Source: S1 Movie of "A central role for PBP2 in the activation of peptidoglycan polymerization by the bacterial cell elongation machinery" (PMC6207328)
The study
The authors use genetics, biochemistry and live imaging in Escherichia coli to ask how the Rod system, the protein complex that builds cell wall during elongation of rod-shaped cells, is regulated. Its parts include the actin-like protein MreB, the glycan polymerase RodA and the crosslinking enzyme PBP2.

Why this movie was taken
It is the wild-type (MG1655, normal PBP2) reference for a matching movie of cells with an altered PBP2. Cells carry an MreB sandwich fusion to mNeonGreen, induced with IPTG; the grey signal is this fusion. Conventional TIRF illumination lights only about 200 nm next to the coverslip, so mainly the near cell surface is seen. One panel, one channel, several cells in the field; cell outlines are not marked. The methods give 1 s intervals for 1 min with continuous illumination (59 frames here), at 37°C. No clock or scale bar is printed. The caption and main text give slightly different names for the fusion construct.

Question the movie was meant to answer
How is MreB distributed at the surface of wild-type cells, and how, if at all, does its signal change in position or brightness over time?

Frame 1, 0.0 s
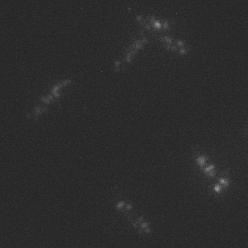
In these rod-shaped *E. coli* cells, MreB is spread over the near surface as separate patches rather than as a continuous coat or one long helix. About half a dozen cells show as rows of spots. In the bright close-up cell, some assemblies are short bars lying roughly across the long axis, as expected for filaments following the circumference. The pair of patches beyond its sparse end lines up almost at right angles to that row, and the inner patch is drawn out along the row rather than across it. The pair therefore probably belongs to a separate cell lying at an angle, the rightmost one, with the sparse stretch as the gap between cells. The dimmer close-up cell, lowest in the field, also has little MreB in its middle; whether that is a division site cannot be told without outlines.

From other work, MreB polymerises with ATP into short, curved, membrane-bound filaments, linked through RodZ and MreCD to RodA, which polymerises glycan strands, and PBP2, which crosslinks them into the wall. Synthesis itself pushes the complex around the cell, at about 10-40 nm/s in *E. coli* (PMC7089770), so directed MreB motion reports active Rod complexes.

The next minute tests whether these patches cross the width, stay put, or gain and lose signal in place. A single frame shows where MreB has assembled, not whether it is building wall.

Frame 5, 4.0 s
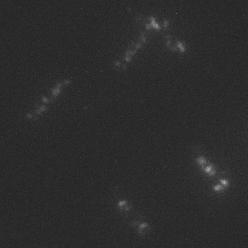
MreB is already moving sideways within its cells after four seconds, while staying at nearly the same level along them. In one upper cell, the small one to the right, two patches at neighbouring levels approach each other from opposite flanks and now overlap as one short bar. Opposed travel in one cell cannot come from the cell rolling or drifting. In the rightmost cell, the lower patch draws out across that cell's own width, while part of it stays where it was. In the bright close-up cell, a crosswise bar becomes a compact, brighter spot.

In the dimmer close-up cell, one spot of the pair weakens as it shifts across the width, and a diffuse group gives way to one clearer spot that is edging the same way. The shifts amount to roughly a seventh of the lit strip at most, as expected if wall synthesis carries filaments at tens of nanometres per second. Brightness will change as filaments rotate into or out of the TIRF layer, so gain or loss need not mean assembly. Four seconds is too short to show that the travel is sustained.

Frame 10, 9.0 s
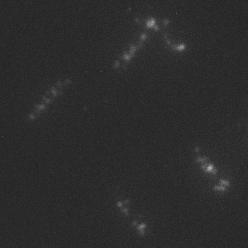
MreB patches are crossing their cells in opposite directions. In the small upper-right cell, the two patches that met at 4 s pass each other: they form one bright focus at about 6-8 s, each now nearer the flank the other came from. The end patch therefore did not turn; two filaments at neighbouring levels went by. In the dimmer close-up cell, the crosswise bar opens into spots drawing toward opposite flanks, so it was probably overlapping filaments below the resolution limit, and the next spot along continues across the width.

In the rightmost cell, both patches dim and shift toward the same flank, and look joined because they lie at adjacent levels. In the bright close-up cell, the patch nearest the rightmost cell gathers into a brighter focus while its neighbour toward the far pole thins out. A faint new spot appears beyond it, at one edge of the cell, where a filament coming round from the side would first enter the TIRF layer. In the upper cell to the left of the small one, a patch brightens near one end. Total MreB signal rises over these seconds, so bleaching is not what shapes the changes.

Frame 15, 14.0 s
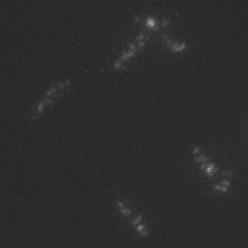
MreB filaments now come into view from the sides of the cells and leave by the other side. In the dimmer close-up cell, a bar builds up at the edge of the sparse stretch. It begins about 10 s at one flank, facing another patch at the opposite flank, so the bar is two filaments entering from both sides rather than one assembling in place. MreB can therefore occupy that stretch, which argues against a division site.

In the leftmost cell, the spot at the end away from its neighbour slides across and fades at the flank by about 13 s, while at the opposite end another spot comes in from the other flank and brightens. In the bright close-up cell, the far-pole spot strengthens as it moves inward from the edge, and the brightest focus stretches obliquely, probably because it holds several overlapping filaments. In the small upper-right cell, the two filaments that passed each other now separate into an arc of short bars.

The brightest upper patch drifts only slowly across its cell, so not all MreB travels at the same speed. From other work, some bound Rod components are immobile at any moment (PMC7089770).

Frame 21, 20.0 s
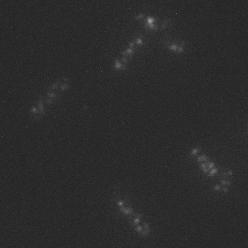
MreB filaments that were bunched together are separating, while others come together. In the bright close-up cell, the oblique focus loses its peak from about 17 s and resolves by 20 s into several smaller spots across much of the width, as expected if overlapping filaments move apart. At tens of nanometres per second, Rod complexes would move roughly 0.1-0.3 µm in six seconds, enough to do this, especially if neighbours travel in opposite directions.

The dimmer close-up cell shows the reverse. The two halves of its crosswise bar, which came in from opposite flanks, meet near the midline by about 18 s as one compact spot, so the bar shortened by convergence rather than by losing filaments. Its next assembly meanwhile nears one flank.

In the leftmost cell, a spot enters at one flank near the end from about 16 s and moves inward. It lies mainly lengthwise from the fading patch beside it, so it is a separate filament. Farther along the same cell another patch, first seen at that flank at about 12 s, is already past the midline. The brightest upper patch stays nearly in place.

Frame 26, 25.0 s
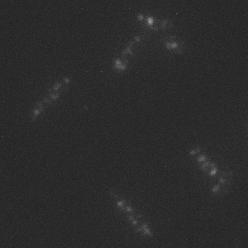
MreB travels across the width in most cells over these five seconds, and some patches have now gone from one side to the other. In the upper cell below the brightest patch, a spot in the half nearer that patch has moved from one flank to the other since about 11 s and is fading at the edge. In the bright close-up cell the far-pole spot, which entered at one flank, has reached and passed the midline. These are the clearest cases so far of sustained circumferential movement.

In the lowest cell, two neighbouring mid-cell assemblies shift in opposite crosswise directions, which whole-cell rolling cannot explain. It fits Rod complexes driven independently by wall synthesis, with no shared direction. In the leftmost cell, the end spot and two others shift the same way, so slight rolling could add to their motion.

In the upper cell below the brightest patch, the end focus widens into a crosswise bar from about 22 s as a second filament comes in from the opposite flank. A patch also enters one flank of the rightmost cell near its far end. The brightest upper patch stays in place while its small neighbour brightens, so mobile and slow MreB coexist.

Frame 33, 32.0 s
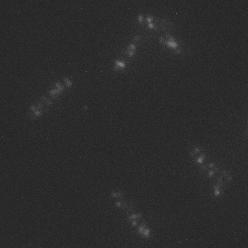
The brightest upper MreB patch now proves to hold separable parts. It dims and lengthens across the cell from about 27-28 s, then resolves into two spots by 31-32 s, one of which heads for a flank while the other stays behind. It was probably several overlapping filaments, some of them moving.

Most gains and losses in this interval have a visible path. In the leftmost cell, the end spot becomes a crosswise pair because a new patch enters at the flank the older one came from. In the lowest cell, one assembly is lost by about 28-29 s as it nears a flank. In the cell below the brightest upper patch, MreB strengthens near mid-cell by 30 s as a patch comes in from the side. In the rightmost cell, the spot at the end farther from the bright cell moves steadily across the width and brightens near the midline, where the cell lies closest to the coverslip.

In the bright close-up cell, signal at the far end approaches one flank while the next assembly shifts slightly and sharpens. Entry into and exit from the TIRF layer therefore explain these changes better than assembly and disassembly, which may still occur.

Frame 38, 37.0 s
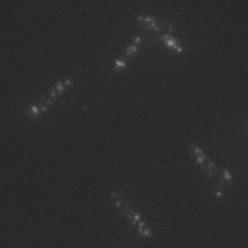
MreB comes round one side of the rightmost cell, at the end near the bright cell, where little was detectable at 32 s. A faint group first seen toward one flank strengthens second by second and moves inward, becoming a compact assembly by 36-37 s. The spot at the cell's other end, too far away lengthwise to be the same filament, is meanwhile leaving by the opposite flank after crossing most of the width since about 24 s. In the bright cell next to it, the mid-cell pair fades.

In the leftmost cell, the end pair gives way to one brighter focus from about 34 s, chiefly because the newcomer brightens as it moves in while the older filament dims on the other side. In the lowest cell, a patch that entered at one flank about 33 s becomes the focus beside the midline. In the upper cell below the brightest patch, the two filaments that came in from opposite sides now lie on top of each other as the bright end bar.

The upper patch that had split keeps dimming and spreading, while in the small upper-right cell a spot enters near the outer end. Each assembly has its own timing and direction, as expected for independently driven Rod complexes.

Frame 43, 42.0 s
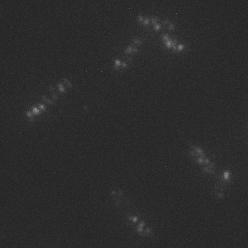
Neighbouring MreB filaments in the leftmost cell now move in opposite directions. From about 39-40 s, spots strengthen on both lengthwise sides of the dominant focus. The inner one came in from one flank and brightens as it crosses, while the dominant focus and the outer spot entered from the other flank and move against it. Whole-cell rolling cannot do this, so these are separate filaments driven independently. The opposite end becomes more diffuse.

In the next cell toward the top, the crosswise end bar separates into two spots by 40 s. The filaments that met there have travelled on toward opposite flanks, so the bar was a brief overlap as they passed. In the topmost cell, patches at neighbouring levels also begin to cross in opposite directions. In the lowest cell, the mid-cell focus continues steadily across the width.

In the rightmost cell, the assembly that entered after 32 s reaches the midline and becomes compact, while the spot at the other end fades at the flank. Brightness thus peaks as filaments pass the part of the surface nearest the coverslip. Gain there need not mean that more MreB polymerised.

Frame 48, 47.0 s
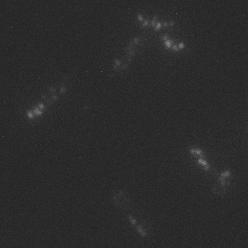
MreB in the bright close-up cell consolidates from a diffuse field into two distinct assemblies, mostly from 44 s: a crosswise bar near the far end and a brighter group farther along. The bar holds filaments that came in from both flanks and are closing on each other. The brighter group runs partly lengthwise and is moving across the width, so it is probably several filaments at neighbouring levels travelling the same way.

The rightmost cell's compact assembly does the reverse. It passes the midline and weakens on its way to the other flank, and by 47 s it looks dimmer and broader. Its tail runs partly lengthwise, which rotation of one filament would not produce, so fainter filaments at neighbouring levels probably show beside it.

In the leftmost cell the dominant focus weakens while the outer spot brightens toward the midline, and the assembly at the opposite end fades after crossing. In the lowest cell, the patch that entered about 33 s has travelled from one flank to the other in roughly 14 s and dims there. Exit from the TIRF layer explains these losses. In the leftmost cell's neighbour, the end focus and mid-cell patches also weaken, without a path I can follow for each.

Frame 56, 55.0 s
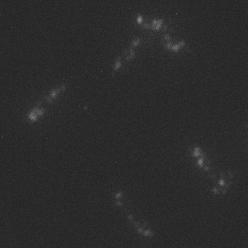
MreB keeps entering the near surface late in the minute, and the total signal in the cells shows no net decline since the start, so bleaching is not running the movie down. In the lowest cell, two spots emerge at the dim end from about 50-51 s, and the outer one moves steadily across the width. The inner spot toward the other end has reached a flank and faded, and the assembly beyond it becomes a crosswise bar.

In the topmost cell, patches at neighbouring levels have crossed in opposite directions since about 42 s, some of them most of the way from flank to flank. This independent two-way traffic is what the earlier small shifts suggested. In the leftmost cell, the end row merges into a broader cluster while signal in the opposite half gathers from about 51 s into a crosswise bar, then a focus.

In the bright close-up cell, the crosswise end bar contracts as its filaments overlap, and the partly lengthwise group resolves into a focus and a fainter neighbour. The rightmost cell's old assembly disperses at its flank, and by 54 s a focus stands at a different level, where its tail lay. That is another filament rather than the first one having moved lengthwise.

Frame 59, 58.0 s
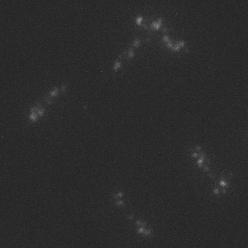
MreB filaments are still crossing and exchanging places as the minute ends. In the bright close-up cell, the end assembly opens from 56 s into a compact spot on one flank and a fainter one nearer the end, as filaments that had overlapped move on, while the focus farther along stays put. The leftmost cell's end cluster likewise resolves into about three spots. A compact spot gathers at mid-cell in its neighbour, the lowest cell's outer end spot continues across, and in the rightmost cell the focus widens and a side spot sharpens.

Over the minute, wild-type MreB forms discrete patches that travel around the circumference. Many enter dim at one flank, brighten near the midline and fade at the other flank, keeping their level along the cell. The clearer ones take roughly 20-40 s to cross the lit strip. If that strip is about 0.8 µm wide (there is no scale bar), this is around 20-40 nm/s, within the 10-40 nm/s expected of Rod complexes in *E. coli* (PMC7089770). Directions are mixed, even between neighbours in one cell. A minority of patches hold their position for 20 s or more. The movie shows the motion; that wall synthesis drives it comes from other work.

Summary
MreB polymerises into short, membrane-bound filaments that, from other work, couple to RodA and PBP2 and are pushed around the cell by wall synthesis. Here MreB forms discrete patches and crosswise bars, never a continuous coat or helix, and many of the patches travel around the circumference. They appear dim at one flank, brighten near the midline, and fade at the other flank, keeping nearly the same level along the cell. Examples are the lowest cell's mid-cell patch (33-47 s), a spot in the upper cell below the brightest patch (11-28 s), and the far-end spot of the rightmost cell (24-42 s). Neighbours often move in opposite directions: two patches in the small upper-right cell pass each other at 6-8 s, and in the leftmost cell adjacent levels run against each other from about 38 s. Many "splitting" and "merging" foci are filaments passing. A minority of patches stay in place for 20 s or more. The total signal ends where it started, so bleaching is not the cause of local losses.

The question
The movie answers most of it. Distribution: MreB occupies separate patches, unevenly spaced along the near surface. Change: position shifts mainly across the width, and brightness rises and falls as patches pass through the TIRF layer. Of 90 patches followed for at least 8 s, 36 moved steadily across the width, 23 one way and 13 the other; the median net shift was about 2.7 times larger across than along. Crossing the lit strip takes roughly 20-40 s. If the strip is about 0.8 µm wide, that is about 20-40 nm/s, compared with an expected 10-40 nm/s for Rod complexes (PMC7089770); without a scale bar the absolute speed is approximate. The true moving fraction and filament lifetime remain open, because crossing patches overlap and filaments leave the lit layer. The matching altered-PBP2 movie also shows patches crossing the width, so any difference between them needs tracking of many cells.

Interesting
1. The direction of travel is set filament by filament, since neighbours in one cell move oppositely at the same time. Confidence is high for the motion. Why a filament picks one direction is not shown; following single filaments for longer, to see whether they reverse, would test whether direction is fixed when a complex starts.

2. Some MreB stays in place while its neighbours cross: the end nearest the leftmost cell in its upper neighbour stays occupied for most of the minute, and one patch sits near a flank of the lowest cell for about 40 s. These may be filaments without active synthesis. In *E. coli*, 58% of bound PBP2 molecules were immobile in other work (PMC7089770). Confidence is moderate for persistence, low for cause. Imaging MreB and PBP2 together, with and without mecillinam, which inhibits PBP2, would test it.

3. Bright foci are often temporary overlaps. The end bar of that upper neighbour forms as two patches meet at 34-36 s and parts again by 40 s. Confidence is high for this case, moderate in general. Brightness at one moment is therefore a poor measure of filament size; structured-illumination TIRF could separate the filaments.

